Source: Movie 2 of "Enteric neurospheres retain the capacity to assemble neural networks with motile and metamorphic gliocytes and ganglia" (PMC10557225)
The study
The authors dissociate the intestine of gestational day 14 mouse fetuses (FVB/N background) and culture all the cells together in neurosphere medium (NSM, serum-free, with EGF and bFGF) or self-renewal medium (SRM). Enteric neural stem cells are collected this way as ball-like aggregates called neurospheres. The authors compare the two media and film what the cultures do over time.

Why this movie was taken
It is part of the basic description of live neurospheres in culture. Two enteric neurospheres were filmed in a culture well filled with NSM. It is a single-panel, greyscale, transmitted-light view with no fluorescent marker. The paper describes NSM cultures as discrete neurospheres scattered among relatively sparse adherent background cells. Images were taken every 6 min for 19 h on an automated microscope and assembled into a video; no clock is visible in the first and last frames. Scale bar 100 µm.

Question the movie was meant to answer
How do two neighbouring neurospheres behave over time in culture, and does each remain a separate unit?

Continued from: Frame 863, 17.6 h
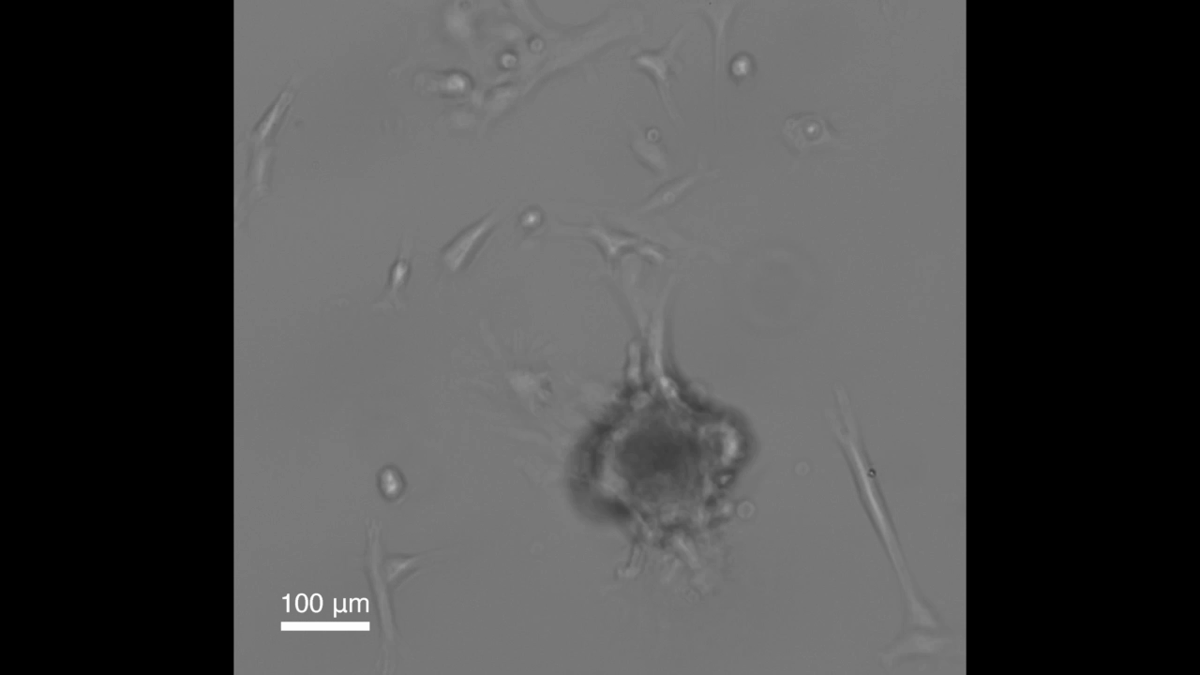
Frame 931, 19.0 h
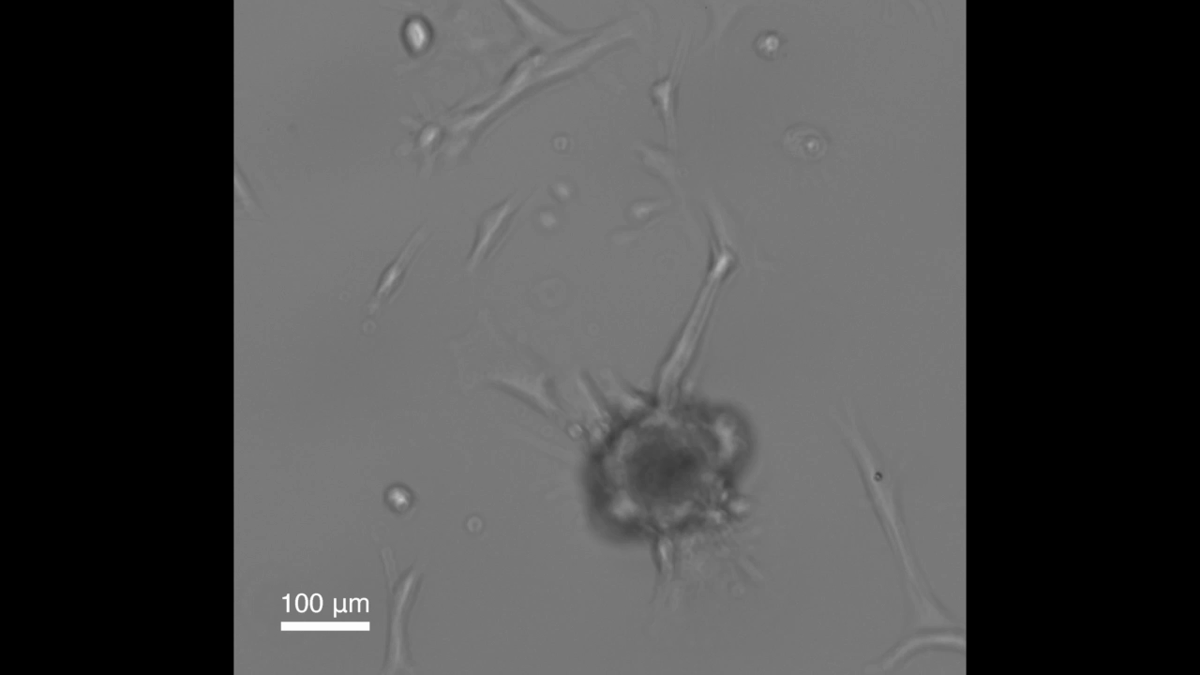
The fused mass ends the film as a single unit, still exchanging grip and perhaps cells with the lawn. It keeps one dark core and no seam, and tightens only slightly: its width falls from about 215 to 205 µm while its longest axis stays near 215 µm. Cadherin adhesion and cortical tension therefore probably only just exceed outward traction.

The upper strands draw together by 18.5 h. One image later, at 18.6 h, the stellate anchor cell has gone from its place, and one thick, straight strand points in a new direction. So abrupt a change suggests that the anchor released or retracted, letting the strand realign under tension. A bright swelling near its end then moves outward, from about 125 to 170 µm beyond the rim by 19.0 h, with a thin extension ahead of it. This looks like an elongated cell crawling out and stretching the strand, though a strand pulled by a lawn cell ahead is also possible.

The neighbouring spreading cell polarises and reaches the rim, where short processes and small round cells appear; it may be joining or towing the mass. Below, the knobbly outgrowths give way to one stout process beside a faint, fibrous veil.

These neighbours therefore did not remain separate, so one final sphere need not represent one founding group of cells.

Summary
Each neurosphere behaves as a cohesive cell mass. Cadherin adhesion and cortical tension probably hold it round, while processes and rim cells grip the lawn and pull outward. At 0.0 h the two spheres lay about 270 µm apart at their rims, one compact and the other with a fan of processes. The fan was lost by 1.2 h. Some large early jumps in spacing were stitching shifts. Measured against fixed specks on the dish, however, the compact sphere crept toward its nearly stationary neighbour from about 1.3 h, covering some 180 µm by 5.1 h, roughly 50 µm per hour. It slid sideways, level with its neighbour, between 5.7 and 6.3 h, and nearly touched by 7.8 h. The two met by 8.6 h, their seam faded by 11.1 h, and one dark core was present from 11.5 h. The mass then rounded unevenly while long strands tied it to the lawn, from about 255 µm long to about 215 µm by 19.0 h, with little change after 17.6 h. At least one cell left it, at about 12.1 h. Floating aggregates came and went without visibly fusing.

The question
The neighbours did not remain separate units; they approached and merged into one. The movie answers this clearly for this pair. Two spheres are distinct at 0.0, 2.0 and 4.0 h and nearly touch at 7.8 h; a broad interface is present at 10.3 h and a single core by 12.7 h, which persists to 19.0 h. The final size is at least as large as expected from the combined volume of two spheres about 140 µm wide, supporting fusion over overlap. The movie answers only partly how they moved: traction, pulling processes and rolling remain possible. The abrupt rounding at 1.2 h leaves a small doubt that the second sphere was the original. One pair cannot show how common fusion is, and without labels cell mixing is unknown. Rates depend on the labelled times: the film holds about 156 distinct images, which at 6 min each would span 15.5 h, not 19 h.

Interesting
1. Floating aggregates appeared to touch the spheres without fusing, whereas the two settled spheres fused. In central neural progenitors, about 5 s of contact within 4–6 µm gives irreversible adhesion, and two small spheres fused within a minute [PMC3367915]. The visitors, mostly blurred and seen in one image each, may therefore never have been close enough in height. Moderate confidence. Test: film in three dimensions, and hold spheres together for set times, with or without N-cadherin blockade.

2. The compact sphere did most of the travelling, with fine processes entering the gap from 6.3 h. Filopodia-driven locomotion that brings neurospheres together has been reported elsewhere, over 30 min to 3 h [PMC3367915]; this approach was slower. It could reflect attraction, guidance by lawn cells, or chance: the sphere changed course after losing contact with a spindle cell near 6.0 h. Movement is certain; directed movement is not. Test: track many pairs at different spacings, with and without lawn cells, and inhibit myosin II.

3. Cells seem to leave the mass along its own strands: a trailing process became a free spindle cell near 12.1 h, and a swelling moved out along the last strand after 18.6 h. Spheres in this medium are typically neuriteless [PMC9496868], and unsorted-gut spheres contain non-crest cells [PMC4370605], so these strands may be glial or mesenchymal cells. Good confidence in one cell leaving, low in tension. Test: sever strands by laser and watch for recoil; film spheres in two colours with Sox10, neuronal and mesenchymal reporters, which would also show mixing of founders.

